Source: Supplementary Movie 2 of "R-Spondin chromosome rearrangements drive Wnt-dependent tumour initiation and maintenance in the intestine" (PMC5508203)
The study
The authors use doxycycline-inducible CRISPR/Cas9 in mice to engineer Rspo2 and Rspo3 chromosome rearrangements found in colorectal cancer, and test what these do in the intestine and in organoids grown from small-intestinal crypts.

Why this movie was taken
It is one of four live recordings comparing organoids with and without the Ptprk-Rspo3 rearrangement, in medium with or without added R-spondin1 (RSPO1). This one shows dox-naive organoids, in which Cas9 was not induced, serving as "WT". They are embedded in Matrigel and grown in EN medium, which contains EGF and Noggin but no added RSPO1 (the full medium, ENR, contains all three). Single panel, greyscale transmitted light, no fluorescent marker. One image every hour over 72 h, starting 24 h after plating, in a Nikon Biostation at 37 °C and 5% CO2. No clock or scale bar is visible in the frames shown; scale is not stated.

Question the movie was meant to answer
How do the size, shape and condition of a wildtype organoid change over three days in medium without added RSPO1?

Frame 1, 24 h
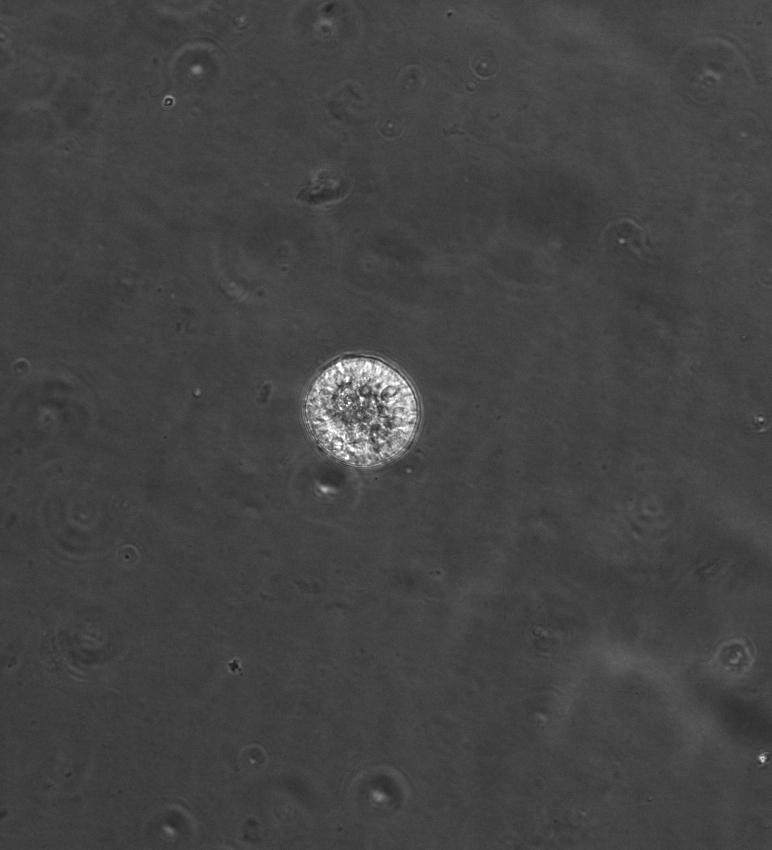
The organoid is a closed, one-layered epithelium grown from small-intestinal crypt tissue, with cell bases against the Matrigel and apices facing a central lumen. Normally, Lgr5 stem cells sit among Paneth cells, which supply Wnt3 as well as EGF and Notch ligands; their daughters become absorptive and secretory cells that are eventually shed into the lumen. EGF drives proliferation and Noggin blocks the BMP signal that restrains stem cells. R-spondin, binding LGR receptors together with RNF43 and ZNRF3, leads to removal of these ligases, which clear Frizzled from the surface, so it amplifies Wnt signals rather than replacing them [PMC4931619]. This unrearranged epithelium should make little R-spondin itself, so the movie asks how long it can maintain itself on EGF and Noggin alone.

At 24 h the organoid looks intact: it has sealed into a nearly perfect sphere with a smooth, sharp border, which suggests tight cell-cell junctions and even tension. Radial streaks at the rim fit tall columnar cells seen side-on, while the darker, granular centre is probably lumen with some shed cells, overlaid by the epithelium above and below. No crypt bud has formed. In the study's full-medium recording a wildtype organoid already carries several buds at this age, so the plain sphere could be an early sign of weak Wnt drive. That organoid is also much larger, however, and this one may simply have grown from a smaller fragment; stem and Paneth cells cannot be identified without markers.

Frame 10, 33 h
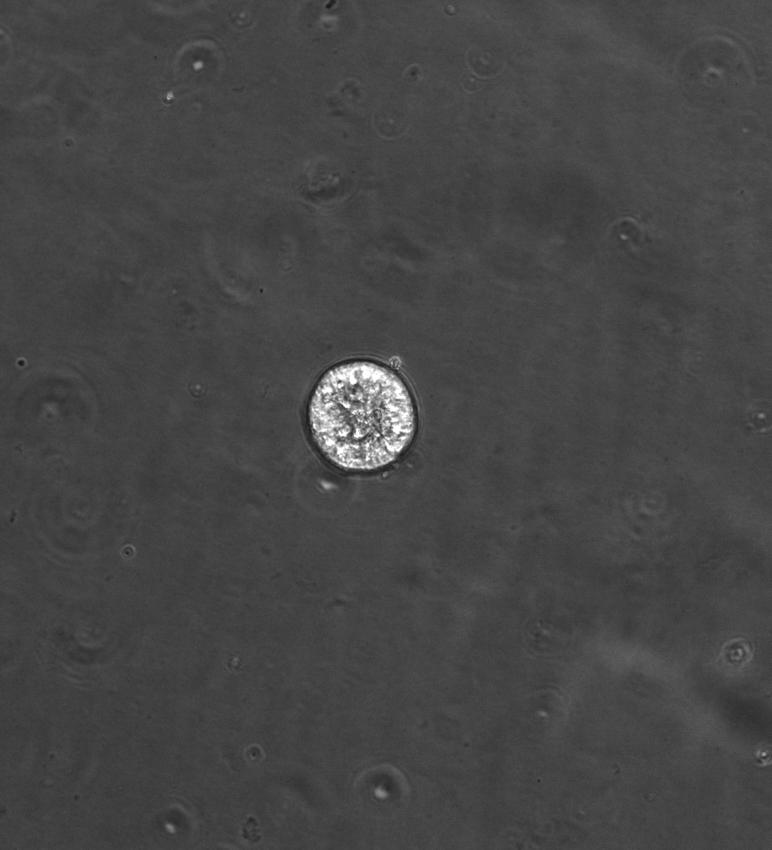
The organoid is holding its size rather than growing: over nine hours it stays a closed sphere of nearly the same diameter, perhaps slightly smaller, with no bud and no clear swelling of the lumen. With EGF present some cells may still be dividing, but any gain is apparently offset by cell loss, or division is already slow.

Some material is leaving on the basal, Matrigel-facing side, at three separate sites. A small round body sits at the margin at 26-27 h and is gone by 28 h. From about 27-29 h small fragments come off a neighbouring stretch, and two or three still lie beside the border at 33 h. By 30 h a larger, clear body bulges from the opposite side, then shrinks to a granular remnant by 31-33 h. That last sequence fits a cell, or a large bleb, pushed out and dying. The border closes smoothly beneath each, so neighbouring cells probably keep the epithelium sealed. Such isolated losses do not prove Wnt shortage. The darker rim and brighter interior may be partly focus drift, so I would not read them as compaction.

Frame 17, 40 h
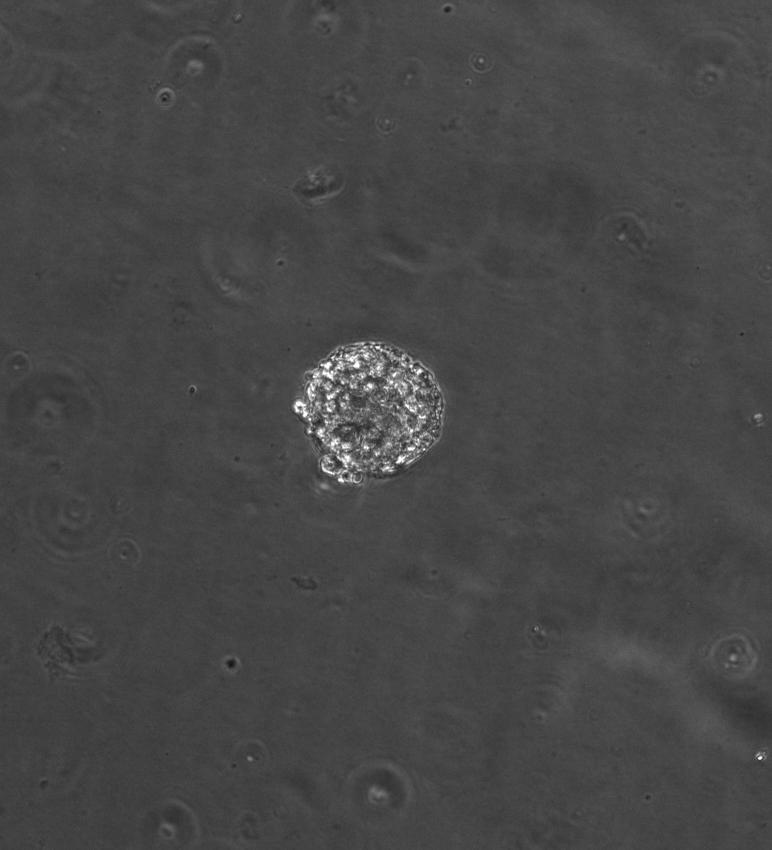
The organoid is losing its epithelial organisation, and the change is abrupt. The cells hold a smooth, sealed sphere through 36 h; by 38 h one stretch of the basal margin roughens, and at 39 h cells or fragments protrude there. By then the trouble is no longer local: the margin on the far side bulges too, and the interior has dulled and lost much of its radial columnar pattern. By 40 h the disorder spans the whole organoid, with coarse, rounded granules inside and clusters of blebs or loose cells around the first site.

The organoid is also about a fifth wider, nearly all of it since 38 h, and it extends mainly away from the first site, where the border has barely moved. If it stayed roughly spherical, its volume rose by about three-quarters in two hours, far too fast for division. More likely cells are swelling, rounding up and losing adhesion, so the tense wall slackens and spreads; fluid entry or flattening could contribute. A focus shift may alter the texture but would not produce the new fragments.

Widespread cell death is the likeliest cause, consistent with failing Wnt support without RSPO1, though this movie alone cannot exclude mechanical rupture, and apoptosis and necrosis cannot be told apart.

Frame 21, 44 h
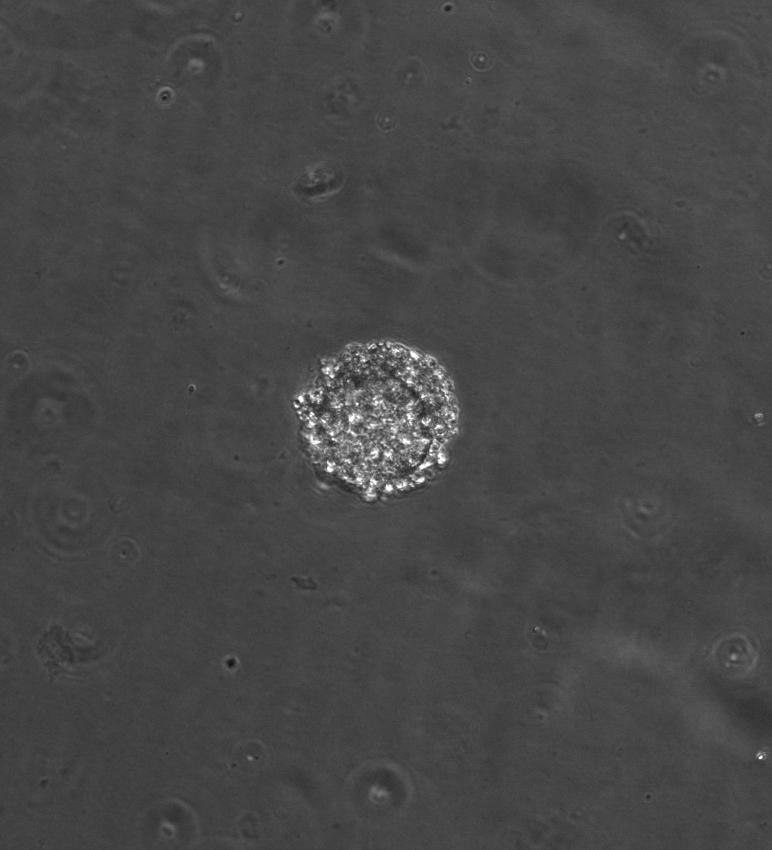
The organoid is coming apart into two compartments: an outer shell of rounded, loosely attached cells around a finely granular core. At 41 h rounded lobes break up the last smooth stretches of margin. By 42 h a dark seam separates shell from core along one side, and at 43 h it runs most of the way round before becoming patchier at 44 h. The core is about as wide as the whole intact sphere had been, and on the side that has spread most the shell lies entirely outside the sphere's former border. The core is therefore too large to be just the old lumen contents, unless these have swollen greatly. More likely outer cells have rounded up and been displaced outward, peeling off a more cohesive mass of remaining wall cells and debris. Focus could sharpen or blur the seam, so its fading is not evidence of resealing.

The organoid widens by roughly another tenth, most of it by 41 h and more slowly after that. Loosening and swelling explain this better than growth. The cells remain clustered, probably held by the surrounding Matrigel. No smooth columnar wall returns, which strengthens the case for lasting collapse, though its cause remains unproven here.

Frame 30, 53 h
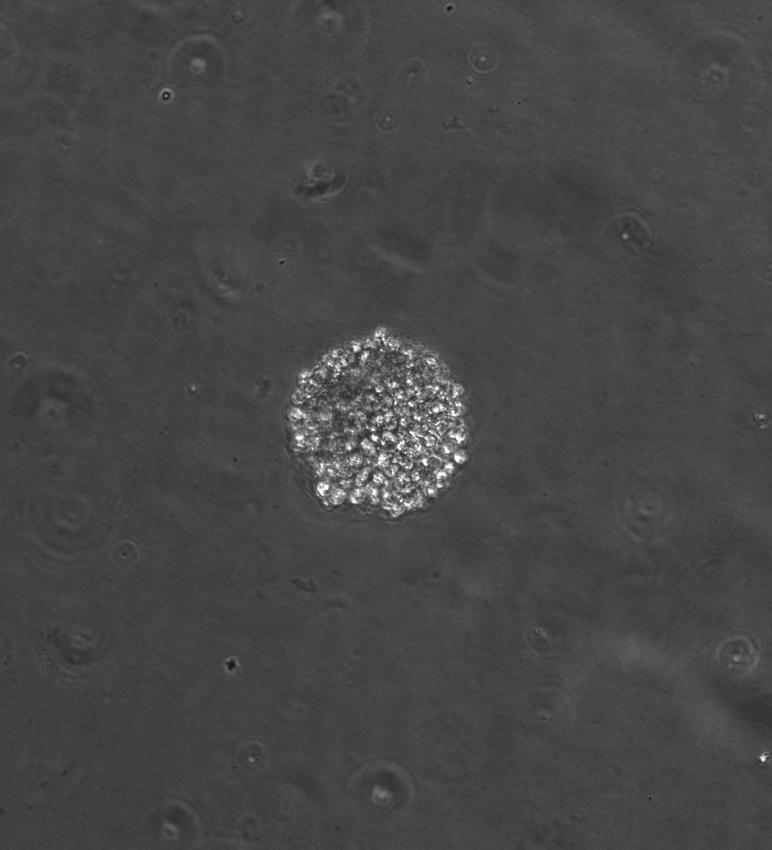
The organoid goes from a shell around a core to a loose, cobbled mass of rounded cells. The seam is sharpest as a dark crescent at 46 h, drawn in around a smaller core than before; it breaks up by 47-48 h and is gone by 52-53 h, when separate, refractile round bodies cover most of the cluster. Most likely the outer cells have finished detaching from one another and settled over or around the core, which is itself loosening. A focal plane nearer the surface could also hide the core, so I cannot say it is gone. A notch beside a protruding lobe fills in by about 50 h, but with round cells rather than a healed columnar wall.

The cluster keeps spreading, its mean diameter rising gradually by roughly another eighth. Loosening and swelling remain likelier than growth, though some division cannot be excluded. The bright, discrete outlines argue against wholesale lysis, but rounded cells could be dying or still alive; a viability dye would be needed to tell.

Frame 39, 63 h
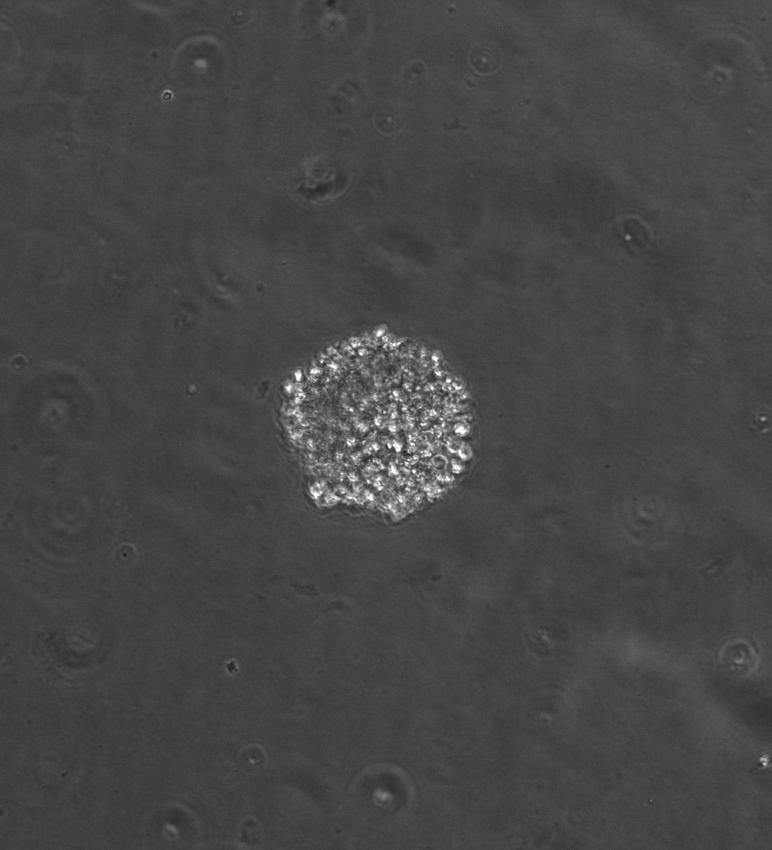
The organoid is settling into a static, probably mostly dead remnant. Its diameter creeps up only about 4%, nearly all by 59 h, then holds. From 59 to 63 h, the same rounded bodies keep their places along the rim, with no bud, sealed border or columnar wall forming. Living epithelium would usually reshape and shed cells over such hours, so this stillness favours death over dormancy, although loosely held living cells can also be quiet.

Toward the middle, many bright, separate bodies give way to finer, duller granules, while rim bodies stay refractile. Dead cells there are probably leaking their dense contents and breaking down; a focus shift could mimic some of this. A clear, ring-like body near the margin persists from about 54 h, fitting a swollen cell ghost or large bleb. This weakens my 53 h argument against widespread lysis. The late plateau also fits exhausted swelling and loosening better than division, but the role of missing RSPO1 still needs the matched recordings.

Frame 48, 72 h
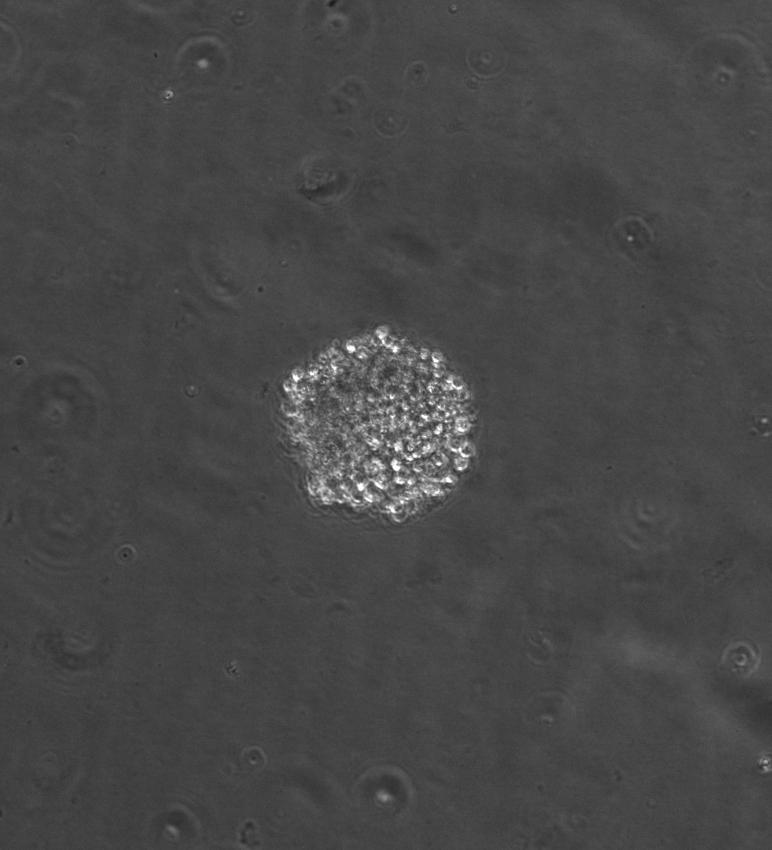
The remnant has stopped spreading and is now, at most, decaying in place. From 63 to 72 h its diameter and outline barely change, and most rim bodies can be followed in the same positions. No bud, lumen or sealed columnar wall appears, so there is still no sign that surviving stem cells are rebuilding an epithelium, although a few living cells could be hidden inside.

The slow change is in texture: the dull, finely granular zone broadens on one side of the cluster, while several bodies at the rim and on the opposite side come to look like rounder, clear-centred rings. Probably membranes are failing and dead cells are losing dense contents or swelling into ghosts, but a slight focus shift could produce part of this. The ring-like body near the margin, sharp until about 67 h, then blurs, but at 71-72 h a fainter ring is still in place, now with a bright granule inside. It has probably not collapsed outright; a condensed remnant within a ghost would look like this, as would a change in focus.

In this organoid, EGF and Noggin alone did not sustain an organised epithelium, but the cause of its collapse remains untested here.

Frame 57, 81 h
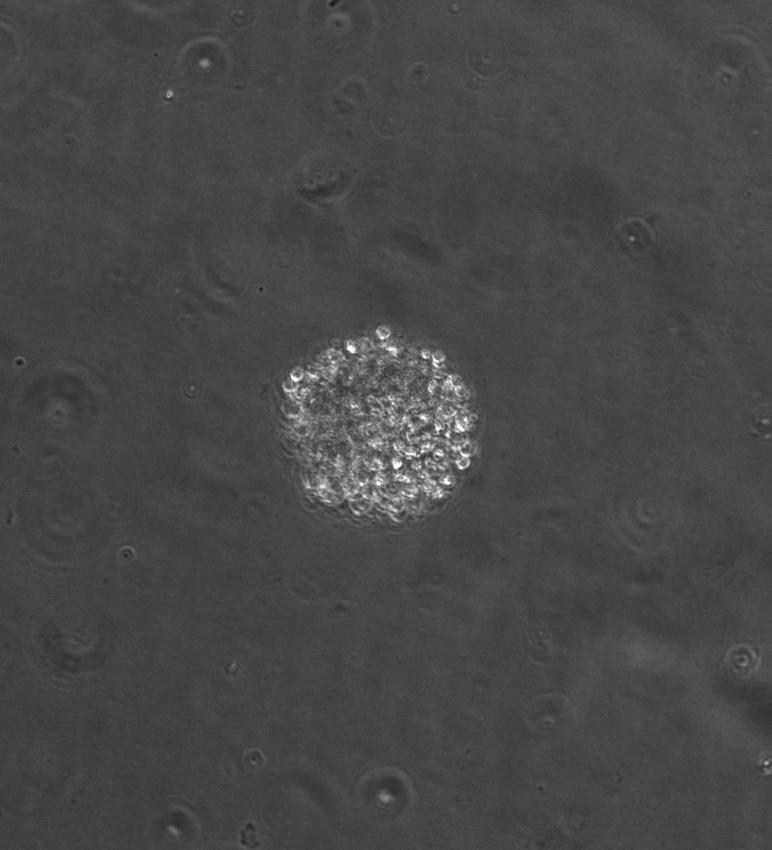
The remnant keeps breaking down slowly in place, with no sign of recovery. Its diameter is essentially unchanged from 72 to 81 h, and the most distinct rim bodies can be followed without moving, so neither migration nor regrowth is apparent. No bud, lumen or columnar wall forms.

What changes is the state of individual bodies. Two at the margin, compact and irregular at 72 h, become round, clear-centred rings by about 77-78 h and then persist. Toward the middle, many small bright bodies blur into dull, granular material, and the shallow indentation along one side evens out. Probably dead cells are swelling as their membranes fail and losing the dense contents that made them refractile, while the Matrigel keeps the debris together. Nearby debris also changes its ring pattern, so focus drift accounts for part of this; the steady positions are firmer evidence than the texture. A few surviving cells cannot be excluded, but none is rebuilding epithelium.

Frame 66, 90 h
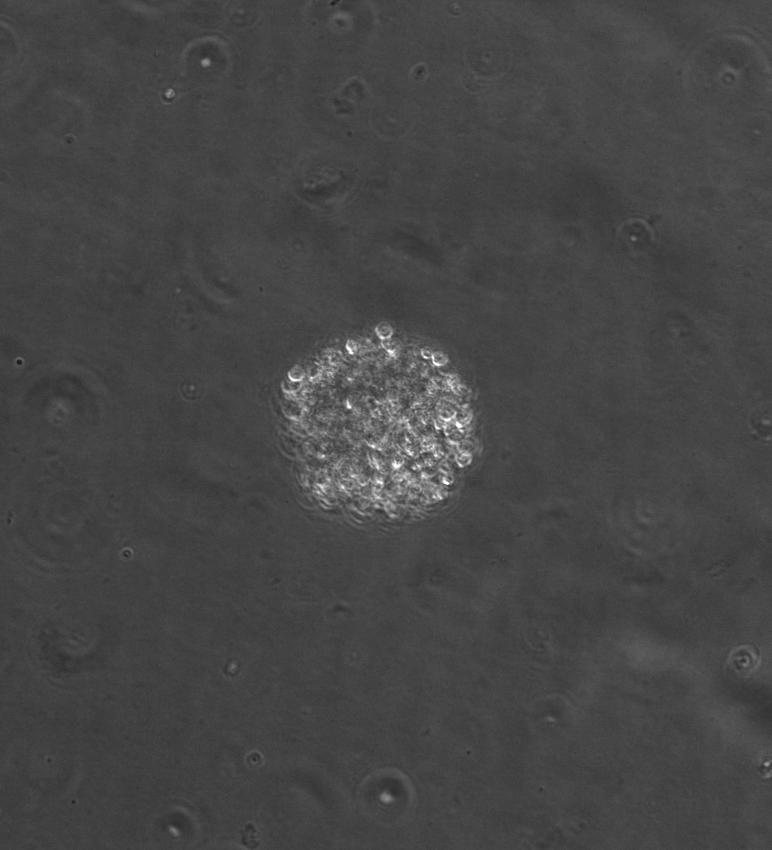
The remnant is still decaying in place, a little over two days after the epithelium broke down. Its diameter and outline stay essentially constant from 81 to 90 h, and the clear-centred rings along the rim keep their positions. No bud, lumen or columnar wall forms, so there is no sign of stem cells restarting growth.

The dead cells probably continue to lose their contents. Many separate, refractile bodies in the middle and toward one side fade gradually into fine granules, and some rim rings widen, the most isolated by roughly a fifth, as ghosts would if water entered through failing membranes. A larger ring with granular contents stands out near one margin by 90 h, perhaps another swollen ghost. Debris in the gel also changes its ring pattern, so focus drift may add to all of this. A small bright body in the dull zone is already faint at 81 h, sharpens by 83-84 h and then stays put; it is more likely a condensed fragment, or one coming into focus, than a new cell.

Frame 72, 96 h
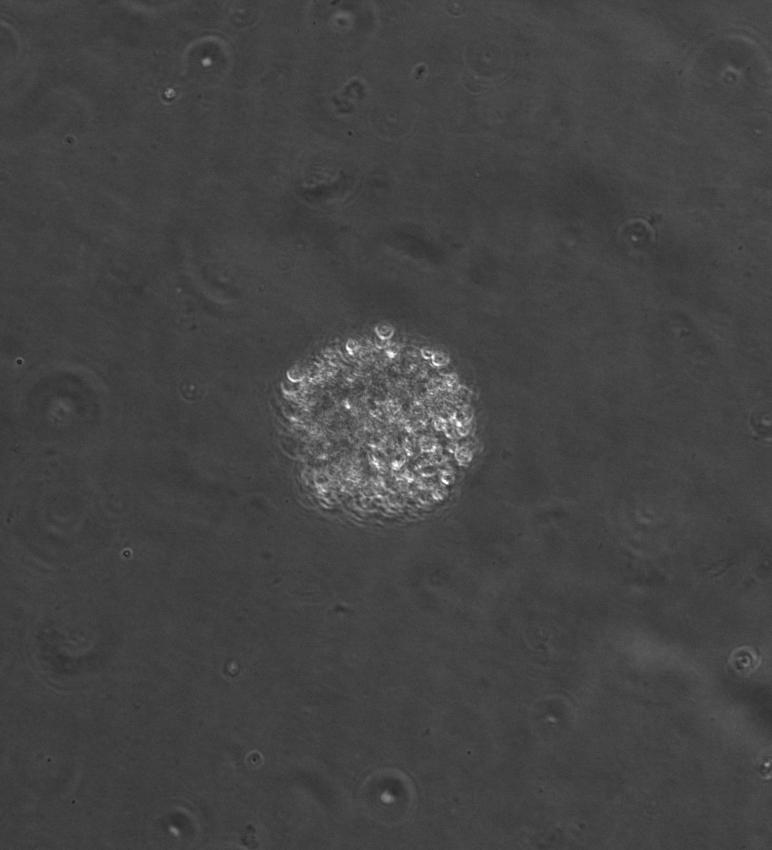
The remnant ends the recording as a stable heap of cell debris, still losing detail but not rebuilding. From 90 to 96 h its outline and diameter stay essentially unchanged, and the rim rings keep their places, the largest looking slightly wider and thinner-edged. No bud, lumen or columnar wall has returned since the collapse around 38-40 h.

Breakdown continues in individual bodies. The larger granular ring noted at 90 h fades over the next few hours and is no longer distinct, and the finely granular zone spreads toward that margin. It was probably a swollen ghost whose membrane finally gave way, though nearby debris also blurs, so it may simply have left focus.

Over the three days, this wildtype organoid kept a sealed sphere for about half a day, then collapsed irreversibly. That fits dependence on added RSPO1 to sustain Wnt signalling, but one organoid without markers cannot show it; the matched RSPO1 and rearranged recordings must.

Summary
Wildtype intestinal epithelium renews itself from Lgr5 stem cells, which need Wnt signalling. Paneth cells supply Wnt3, and R-spondin keeps Wnt receptors at the cell surface by removing RNF43 and ZNRF3 [PMC4931619]. EGF and Noggin support growth and block BMP, but do not replace R-spondin.

From 24 to about 36 h the organoid kept a smooth, sealed, unbudded sphere of nearly constant size, losing only small bodies from its basal side. At 38 h its margin roughened at one stretch, at 39 h the far margin bulged as well, and by 40 h the columnar pattern had broken down throughout. A shell of rounded cells, lying largely outside the sphere's former border on one side, surrounded a granular core by 43 h and became a loose cobbled mass by 53 h. The cluster widened until about 59 h, probably by swelling and loosening. From 63 to 96 h it stayed in place while bright bodies faded into granules or became clear-centred rings, as expected of dead cells losing their contents. Failing Wnt support is the likely cause, but Wnt activity was not measured.

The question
The movie answers the descriptive question clearly for this organoid. Its diameter was steady at first, then rose to roughly 1.6 times the starting value by 63 h and changed little afterwards. Its shape went from a sealed sphere (24 h) to a roughened, blebbing body (40 h) and then an irregular cluster of rounded bodies (63 h). Its condition went from intact to disorganised and probably dead, with further decay at 81 and 96 h and no bud or recovery.

Whether missing RSPO1 caused this is answered only partly. In the study's other recordings, a wildtype organoid with RSPO1 and two rearranged organoids without it kept organised, growing buds for the same three days. In other work, mouse crypts plated in EN medium failed to form organoids within four days [PMC5814218]. Both fit RSPO1 dependence. But the comparison organoids were already budded and larger at 24 h, there is one organoid here and no viability marker, and one bud of a rearranged organoid given RSPO1 also turned coarse and lobed late, so such disorder may have other causes.

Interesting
First, the organoid widened while its epithelium failed: its projected area rose about 2.4-fold, much like the budding organoids in the other recordings (2.4- to 2.6-fold). Size alone would mistake collapse for growth. I am confident of the mismatch, less so of its cause. Live three-dimensional imaging with a membrane label, a viability dye and EdU would separate swelling, flattening and division.

Second, disorder appeared first along one stretch of margin and involved the whole organoid within about two hours, yet the mass then spread mainly away from that stretch. Death or loss of tension may spread between neighbours, or all cells may reach a threshold together. That stretch lies beside an out-of-focus body already present at 24 h, so local damage is possible; confidence is low. Imaging every few minutes with caspase and Wnt reporters, in many organoids with and without RSPO1, would help.

Third, rim bodies stayed distinct as rings longer than those in the middle, which became granular. Basal cells held by Matrigel may break down differently from cells near the lumen; focus drift makes this tentative. Z-stacks with propidium iodide and annexin V would test it.

